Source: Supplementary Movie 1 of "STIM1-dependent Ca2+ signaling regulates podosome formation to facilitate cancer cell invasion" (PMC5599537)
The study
The authors test whether calcium signalling that depends on STIM1, the endoplasmic reticulum calcium sensor for store-operated calcium entry, affects podosomes (actin-rich structures on the underside of cells) and cell invasion. They use siRNA and inhibitors in cultured cells.

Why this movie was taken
It is one of a pair comparing podosome rosette dynamics in control and STIM1-siRNA cells. The caption does not say which condition this is; from the order in the text it is probably the control, but this is unsure. The cells are v-Src-transformed mouse embryonic fibroblasts stably expressing GFP-actin, on fibronectin-coated glass at 37 °C. The single grey channel should be GFP-actin (brighter means more actin). Imaging was by deconvolution microscopy, one image per minute for 2 hours; this file has only 21 frames (about 17 distinct) and no clock, so its real interval and duration are unknown. One panel. Printed scale bar 20 µm; field about 28 µm wide.

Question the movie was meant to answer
How do actin-rich podosome structures change in shape, brightness and position over time, and how long does any one last?

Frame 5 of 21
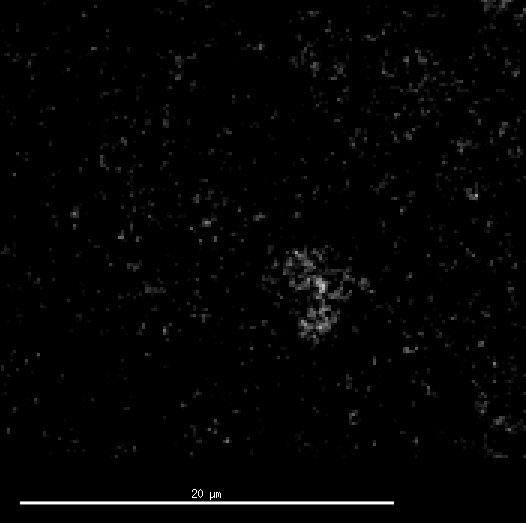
These fibroblasts carry v-Src, a constantly active tyrosine kinase that dismantles stress fibres and drives actin into podosomes at the ventral membrane. In other Src-transformed cells, phosphorylation of substrates such as cortactin and Tks5 recruits N-WASP and Arp2/3, which build branched actin cores. Podosomes can group into rosettes, which anchor to the matrix through integrins and degrade it. In v-Src fibroblasts a rosette expands by assembling new actin at its outer rim while older actin is lost at the inner rim [PMC3857171]. The experiment asks whether STIM1, which opens plasma-membrane calcium channels when the ER store empties, influences that cycle; this is probably the control cell, but that is unconfirmed.

The cell is building a new podosome cluster. The site holds only a faint patch, no stronger than one elsewhere, in frame 1; GFP-actin then stands out from frame 2 and the patch spreads from about 8 to 14-16 µm² by frames 4-5, when it condenses and brightens to about 5 µm across. A second small spot nearby in frame 3 does not last. Growth on a nearly empty site points to assembly from scratch, rather than an older rosette breaking up. The cluster's grain is finer than a single podosome, so its apparent loops are not resolved cores, and no cell edge or stress fibres are visible.

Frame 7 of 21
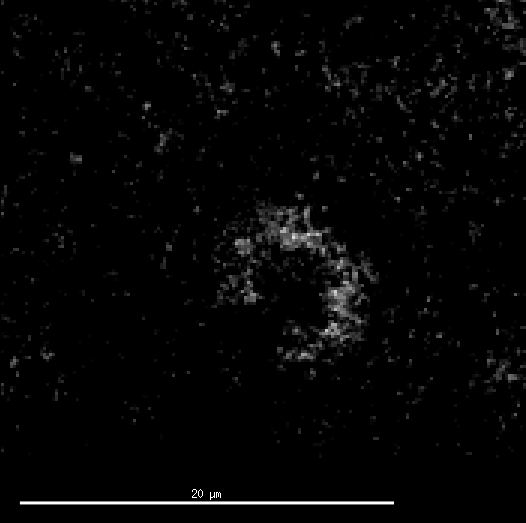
The cell is turning its compact actin cluster into a podosome rosette: GFP-actin first bends into a crescent, then extends around a dark centre as a horseshoe about 9 µm across, still open on one side. Roughly two-fifths of the cluster's former site has gone dark and now borders or lies in the hollow, while the rest remains within the bright arm, so actin was lost on the inner side while it accumulated around it. The bright area more than doubles without dimming, which suggests net actin recruitment rather than simple spreading.

This fits the known rosette cycle, in which Arp2/3-driven assembly adds podosomes at the outer rim as older cores disassemble inside, though outward sliding of existing podosomes cannot be excluded here. Growth is uneven: one flank barely advanced while the opposite side gained a new, patchy arm, probably reflecting local differences in Src signalling or adhesion. The sequence from faint patch to cluster to open ring is that of a young rosette expanding. Calcium-activated calpain might help clear the inner podosomes, but GFP-actin cannot show that.

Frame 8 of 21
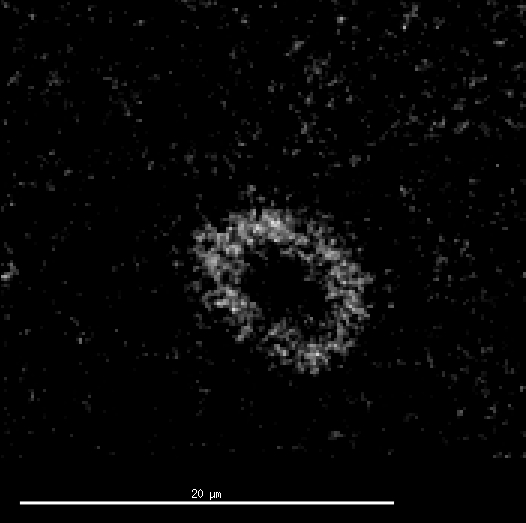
The cell has almost closed its horseshoe into a complete podosome rosette by building actin into the open sector. The weak, patchy flank has become a dense band and lengthened toward the opposite arm, leaving only a narrow, thin seam between them. Because the rest of the ring kept its GFP-actin, the new sector probably reflects fresh assembly, with Arp2/3 nucleating new cores beside existing ones, rather than existing podosomes sliding round to fill the gap.

Growth was both around the circumference and outward on one side: the filling flank moved outward by about 1.5-2 µm, while the far flank stayed nearly in place, so the rosette became an oval of about 10.5 by 7.5-8 µm. Its band is roughly 1.5-2.5 µm thick around a hollow that remains almost empty, suggesting that the conditions favouring assembly are still confined to the ring. A closed ring might concentrate adhesion and protease delivery around its perimeter, but matrix degradation is not imaged here.

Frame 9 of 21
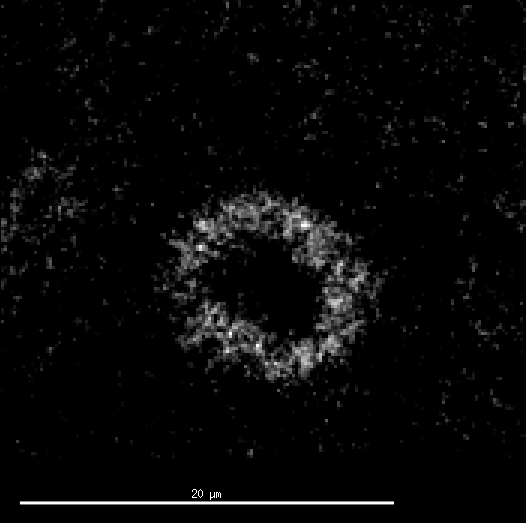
The cell has sealed the seam and is now expanding its podosome rosette outward, to about 11–11.5 µm at its widest. GFP-actin bridges the former gap, while the hollow grows from roughly 4–4.5 to 5–6 µm across. The band stays about 2–2.5 µm thick, so the cell is probably adding actin outside about as fast as it removes it inside. Part of the old band on the expanding flank is now empty hollow, as expected if older podosome cores disassemble while Arp2/3 builds new ones beyond them; outward sliding could look the same at this sampling.

Expansion remains lopsided: one flank moves out by about 1.5 µm while the opposite one holds its place. The advancing flank now contains the ring's faintest sector, perhaps because local assembly lags behind clearance. Away from the rosette, a faint, diffuse actin patch has appeared, too weak to call a second podosome cluster.

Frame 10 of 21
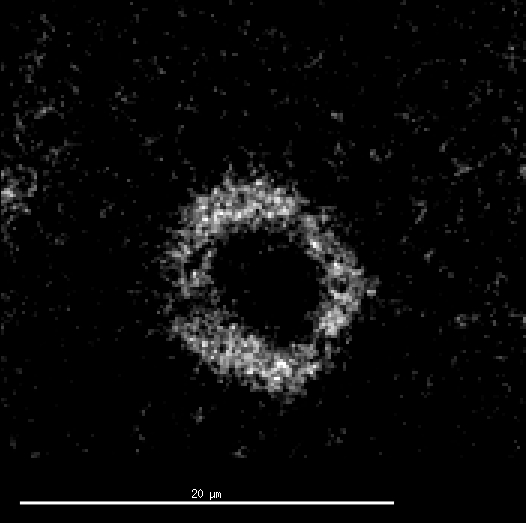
The cell is now strengthening its rosette and changing where it grows. GFP-actin becomes denser along two opposite arcs, which each move outward by roughly 0.5–1 µm, so the ring gains about 1.5 µm along that axis and reaches about 11.5–12 µm. The flank that led the previous expansion has stalled. Its faint sector now holds two thin actin strands, though a weak spot remains, which supports assembly there having lagged behind clearance.

The arcs between the growing ones are thinner, down to about 1.5–2 µm in places, while the growing arcs thicken to about 2.5–3 µm. The hollow stays empty and similar in size but rounder. Assembly and disassembly are therefore probably balanced locally, with Arp2/3 activity or adhesion varying around the ring; sideways redistribution of actin could contribute.

The distant patch is now more compact and brighter at the field edge, possibly a second podosome cluster, but it is cut off by the field.

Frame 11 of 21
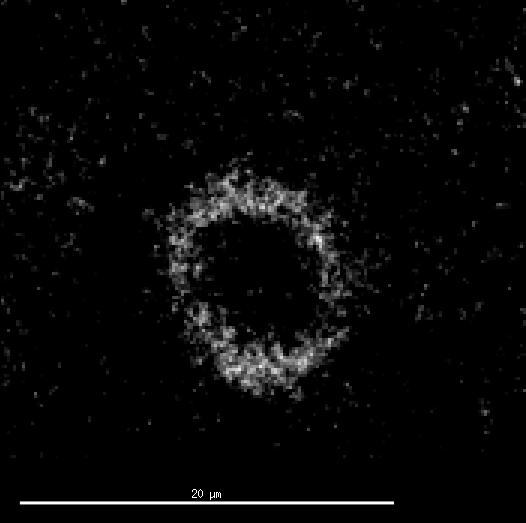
The cell is now redistributing actin around its rosette without expanding it. The outer footprint is essentially unchanged, near 12-12.5 µm on the longer axis and slightly narrower across it, while the hollow widens from about 6 to 6.5 µm. GFP-actin is about a third dimmer around the ring, but the speckle outside the rosette falls by about as much, so this overall dimming cannot be read as net actin loss; focus or image scaling would do the same.

What stands out from it is uneven. The flank opposite the earlier expansion loses most, its share of the ring's signal falling from about 12 to 8%: its dense clusters are gone, its outer edge retreats by about 0.5-1 µm, and a nearly empty seam opens. This loss from outside departs from the simple cycle of outer assembly and inner clearance, and probably reflects weaker Arp2/3 assembly or adhesion there. On the flank that led expansion, the inner strand largely disappears while the outer one remains as a thin band, consistent with inner clearance.

The distant patch has dispersed, so it was not a lasting podosome cluster. Whether the rosette is remodelling or starting to disassemble is still unclear.

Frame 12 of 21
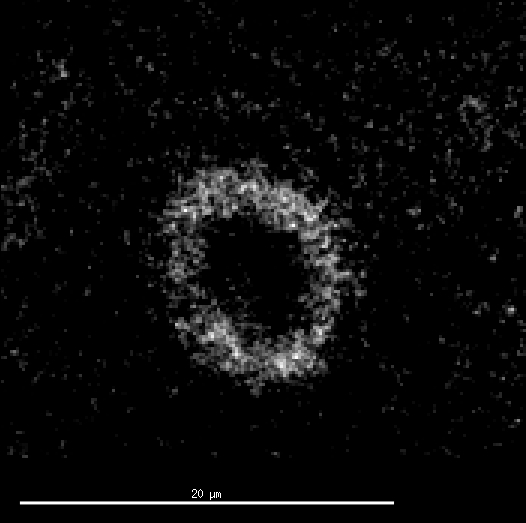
The cell is refilling the thinned flank of its podosome rosette, which argues that the last frame's thinning was remodelling rather than the start of dismantling. GFP-actin strengthens most on the flank that had thinned to a narrow strand, whose share of the ring's signal rises again, and the gap below it closes. On the opposite side, the seam refills only weakly.

The outer footprint is almost unchanged at about 12-13 µm by 10 µm, and the hollow narrows only slightly, from about 6.5 to 6 µm. Some actin therefore returns to ground the ring had cleared, so the interior is not permanently closed to assembly. Renewed Arp2/3 nucleation beside surviving podosomes is the likely cause, though inward sliding could contribute, and the ring as a whole has shifted by about 0.5 µm. The ring is brighter overall, but speckle outside it nearly doubles, so total actin recovery cannot be claimed; the change in shape is the safer evidence. Expansion has paused; remodelling continues around a persistent ring.

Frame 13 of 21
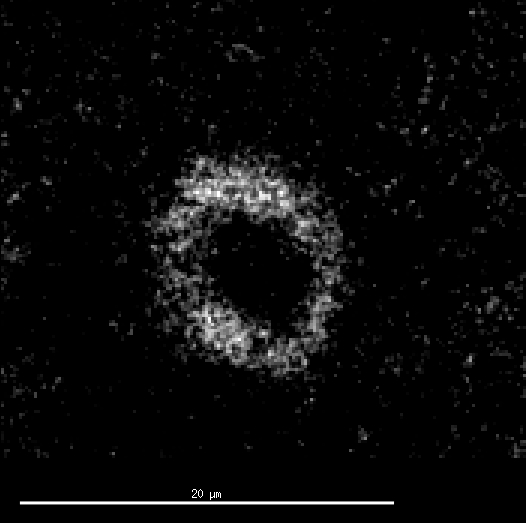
The cell is keeping its rosette at nearly constant size while shifting actin assembly around the ring, so the mature ring is still turning over. The flank with the weak seam recovers most clearly: sparse GFP-actin now spans the gap, and the band broadens outward by about 0.5-1 µm. On either side of it, one arc brightens and edges outward, while the other condenses into a thicker, denser patch.

Elsewhere the ring loses actin. The opposite flank, rebuilt in the last interval, thins again from inside to about 1.5 µm, and the dense arc next to it breaks up; another arc loses its brightest cluster and its outer edge retreats by up to 1 µm. The hollow stays about 6 µm across and in nearly the same place, so the ring did not simply drift. Gains and losses therefore seem to alternate between sectors, perhaps because they compete for actin or Arp2/3, though local signalling could also explain this. Frame-to-frame graininess makes the smaller shifts uncertain.

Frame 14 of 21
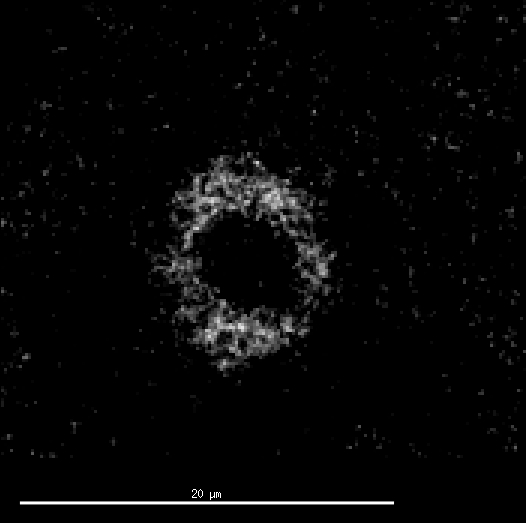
The cell is now withdrawing its rosette from several sides, so the ring becomes smaller instead of just trading actin between sectors. The footprint falls by about 15%, from roughly 13 by 10 to 11.5 by 9 µm, after staying constant through the previous frames. The flank opposite the early expansion, already thinned, loses its outer GFP-actin and its edge retreats by about 0.5-1 µm; the neighbouring end retreats by about 0.5 µm. Between them, a sector breaks into sparse patches and nearly opens a gap.

The hollow does not grow to match and narrows slightly, to about 5.2 µm, and a dense patch beside the weak sector extends toward it and inward over ground that was hollow. Outer loss paired with inner gain reverses the expansion cycle. Inward Arp2/3 assembly or myosin-driven contraction of linked podosomes could explain it; GFP-actin cannot separate them. The ring did not simply drift, because the far outer edge did not advance to match.

The arc that strengthened last time is dimmer, but speckle outside the ring halves as well, so that dimming may be focus. Whether this starts disassembly or is another passing imbalance is unclear.

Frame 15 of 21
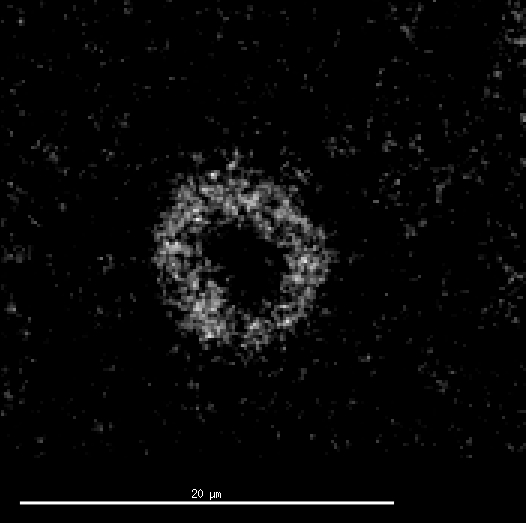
The cell is repairing the weak sectors of its rosette and spreading GFP-actin more evenly around it, so the near-gap of the last frame did not start a local collapse. The flank that had withdrawn thickens again, mostly inward, and the sparse sector beside it refills as a continuous arc. The opposite flank, long the site of the weak seam, broadens outward by up to about 1 µm into a band roughly 2.5 µm thick.

The dense patch that had been extending inward now breaks up, leaving a thin spot, and its outer edge retreats by about 0.5-1 µm. The ring therefore becomes rounder, shortening from about 11.5 to 10.5 µm while staying about 9.5 µm across, and the hollow narrows from roughly 5.2 to 4-4.5 µm. Arp2/3 assembly probably shifted to the depleted sectors; actin released nearby could supply it, but recycling cannot be traced here. The outer footprint barely falls while the hollow loses about 40% of its area, so the main change is inward thickening of a closed ring rather than further contraction of its outline.

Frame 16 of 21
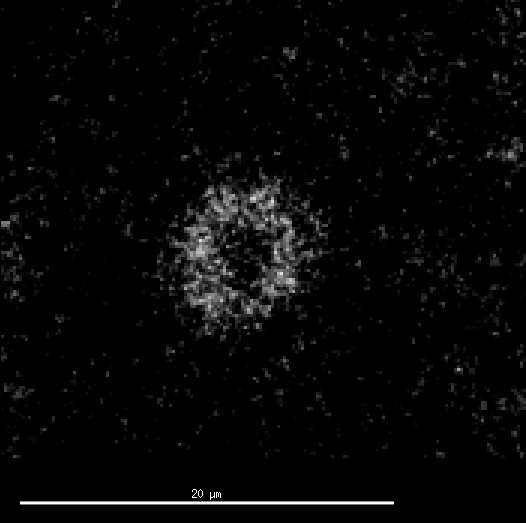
The cell is now contracting its rosette from nearly all sides, so the shrinkage that began two frames ago was not a passing imbalance. The dense GFP-actin band moves inward by about 1-1.5 µm on most sides, reducing the ring from roughly 9.5 by 10.5 to about 6 by 8 µm. The hollow narrows from about 4.5 to 3 µm and its edges gain faint actin. Its centre barely shifts, which rules out simple drift.

Sparse actin remains on two flanks where the old outer band stood, which suggests that outer podosomes are being dismantled in place while new cores assemble inside: the expansion cycle in reverse. Myosin-driven contraction could also pull linked podosomes inward and leave remnants behind. The band covers much less area without becoming clearly brighter, so actin loss probably exceeds inward assembly rather than the same actin simply being packed closer. A focus shift could weaken the outer signal, but not bring the dense band inward.

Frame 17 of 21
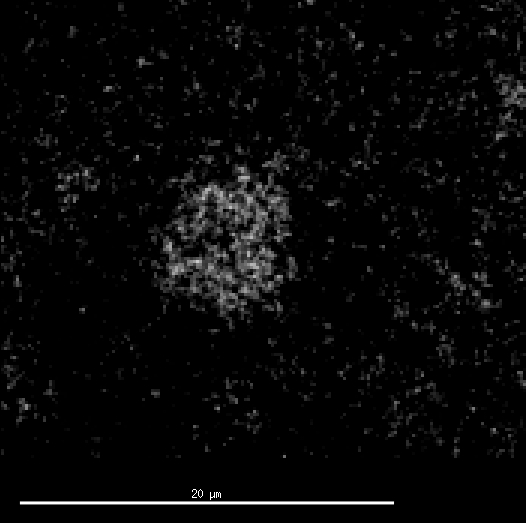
The cell is losing the ring organisation of its rosette: GFP-actin now fills most of the former hollow, leaving a compact cluster with only a small, off-centre gap. This is not just further contraction, because the footprint stays the same, roughly 7 by 9 µm. One flank spreads outward by about 1 µm while the dense arc opposite gives way to actin lying 1-1.5 µm further inward, and the sparse remnant outside that arc disappears. The whole assembly is thus displaced by about 1 µm; uneven growth and loss could do this, but movement of the cell or stage cannot be excluded, and would account for much of that arc's apparent inward step.

The filled hollow is the change that displacement cannot explain. Inner clearance has stopped keeping the centre empty, probably because Arp2/3-driven assembly is no longer confined to the rim. Myosin could pull some podosomes inward, but packing alone should brighten the cluster, whereas its densest patches become dimmer and more dispersed. Speckle outside the cluster is stronger in this frame, so a general dimming of the image is an unlikely reason. The cluster now resembles the actin assembly that preceded the ring, so it could dissolve or seed another rosette.

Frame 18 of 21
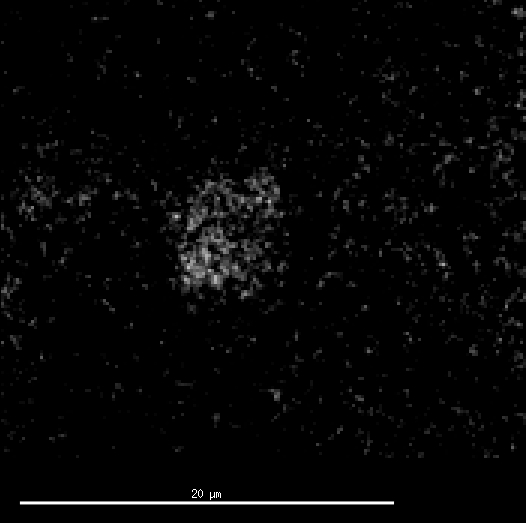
The cell is now dismantling its former rosette unevenly, so the disorganised cluster is fragmenting instead of reopening into a ring. It shrinks from about 7 by 8 µm to roughly 6 by 7 µm, with edges retreating by about 1 µm on two adjoining flanks. GFP-actin becomes sparse through much of the side that was densest after the ring filled in, leaving a thin arc and a small separate patch along the far edge.

One clump about 3 µm across keeps its brightness and now covers the last off-centre gap. Actin is therefore still assembling or gathering there, probably through residual Arp2/3 activity, although inward sliding could also contribute. Elsewhere, core disassembly probably outpaces renewal. Background speckle is fainter too, so focus or bleaching may exaggerate the loss, but neither explains its unevenness. Dissolution is now more likely, although the surviving clump could still seed another rosette.

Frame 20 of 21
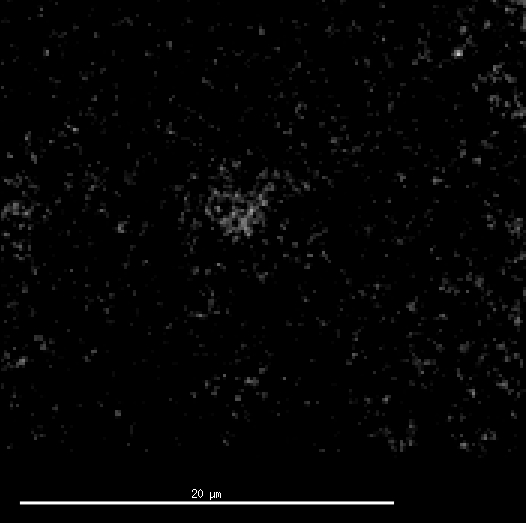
The cell has now dismantled most of the former rosette. The cluster of about 6 by 7 µm first loosens into two dim groups while keeping much of its extent, then shrinks to one remnant roughly 3.5 by 2.5 µm. The clump that seemed the likely survivor did not persist in place: its site empties, while dense GFP-actin appears about 1-1.5 µm closer to the cluster's centre, then also weakens. Short-lived assembly beside dying podosomes or inward sliding could produce that shift.

Because the remnant is both smaller and dimmer, actin was lost rather than packed closer. Background speckle stays broadly similar, so bleaching or defocus alone is unlikely. Core disassembly, probably through filament severing and debranching by proteins such as cofilin, now outpaces Arp2/3 renewal. Weakening Src signalling or integrin adhesion might be upstream; neither is imaged. No new ring appears nearby, so dissolution is strongly favoured over re-seeding.

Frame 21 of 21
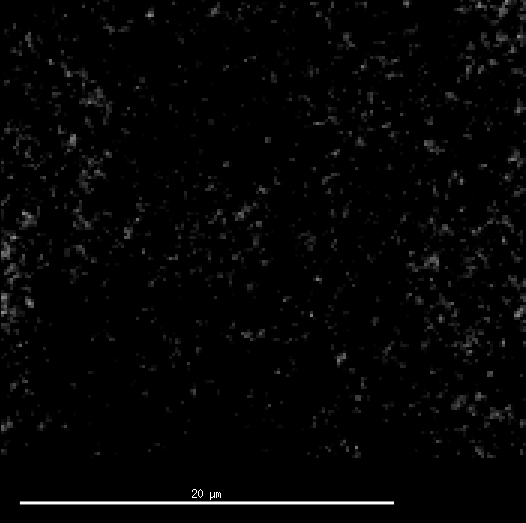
The cell has finished dismantling its rosette. The last remnant, about 3.5 by 2.5 µm one frame ago, has lost its mesh of GFP-actin, leaving scattered specks and one streak about 1 µm long, no brighter than specks elsewhere. Surrounding speckle did not fade, and is slightly stronger near the field edges, so bleaching or defocus alone would not explain the loss. No displaced cluster appears nearby, so the remnant did not simply slide away; its filaments were probably depolymerised into the diffuse actin pool once Arp2/3 renewal failed. Re-seeding is not seen by the end of the movie.

Faint actin at one edge of the field is denser, but a similar patch dispersed earlier, so it cannot yet be called a new podosome cluster.

The rosette therefore expanded, remodelled as a closed ring, contracted, filled in and dissolved. Whether STIM1-dependent calcium entry sets that lifetime requires the paired movie and a known frame interval.

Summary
In this v-Src fibroblast, constant Src signalling directs actin into podosomes. In related cells, Arp2/3 builds their branched cores, and rosettes expand by assembly at the outer rim and loss at the inner rim [PMC3857171]. The balance between these processes, inferred here from GFP-actin, probably set the rosette's form. Times are frame numbers because the interval is unknown.

A faint patch grew on a nearly empty site (frames 1–4) into a cluster about 5 µm across (5), opened into a horseshoe (7), nearly closed (8) and sealed into a ring (9). As actin accumulated outside and disappeared inside, the ring reached about 12 µm (10). It then kept a constant footprint while sectors thinned and recovered (10–13), so the mature ring was still turning over. It withdrew from several sides (14), evened out and thickened inward (15), and contracted to about 6 by 8 µm (16). Actin filled the hollow (17), and the cluster then fragmented (18), shrank to a remnant (20) and disappeared (21). Expansion and contraction probably reflect opposite placement of assembly and disassembly, although sliding or myosin-driven pulling could contribute.

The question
The movie answers this partly. It clearly shows one rosette's whole course in shape and size: faint patch and cluster (1–5), horseshoe (7–8), ring (9–16), filled cluster (17) and dissolution (18–21). Actin was densest in the expanded ring (10–13) and fell during breakup. Between frames 10 and 15, total ring brightness rose and fell with the speckle outside it, so only the uneven, sector-by-sector changes there are good evidence of actin gain or loss. The assembly's centre also shifted by several micrometres.

The structure became distinct at about frame 2 and was gone by 21, with a closed ring at roughly frames 9–16. All 21 frames differ, but real lifetime is still not measurable: the course would take just under 20 minutes if they are consecutive one-minute images, or nearly 2 hours if they span the full recording. Rosettes assembled from scratch in Src-transformed NIH3T3 cells last a median of 204 minutes, with quartiles of 87 and 387 [PMC5765046], which makes the longer reading more plausible. Individual podosomes cannot be followed.

The companion movie also shows one rosette, about 17–19 µm across, that opens as a ring, fills, compacts and dissolves. It brightens strongly as it fills, unlike this one. With one cell each, no stated condition or interval, and possibly different display scaling, STIM1's role cannot be judged.

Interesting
First, the assembly's centre moved about 5 µm in one general direction between frames 5 and 17, partly through lopsided growth and retreat. Rosettes might travel by building actin on one side and losing it on the other. The companion rosette moved more than 10 µm while the tip of a fibre at its cell's edge stayed nearly in place, so travel there is not stage drift. In this movie nothing fixed is visible, and one step of about 1 µm (16–17) looks like displacement of the whole outline, so confidence is moderate. Fixed beads, a membrane marker and photoconvertible actin would separate these.

Second, the ring died by contracting and filling in (16–17), rather than simply fading or bursting. The companion rosette also filled before it disappeared, so this may be a common end stage rather than a feature of one condition. Loss of inner clearance, or myosin contraction, may precede dissolution. I am confident of the sequence but unsure of its cause. Acute myosin or Arp2/3 inhibition at maximum size, with cortactin and myosin imaging, would test it.

Third, weak sectors recovered while others thinned (11–15), suggesting competition for actin or Arp2/3, or travelling signals. Confidence is low given one ring, grainy images and image-wide brightness swings. Unwrapping many rings into angle-time plots, normalised to background and imaged alongside a calcium or Src activity sensor, could show whether the alternation is real and what precedes it.

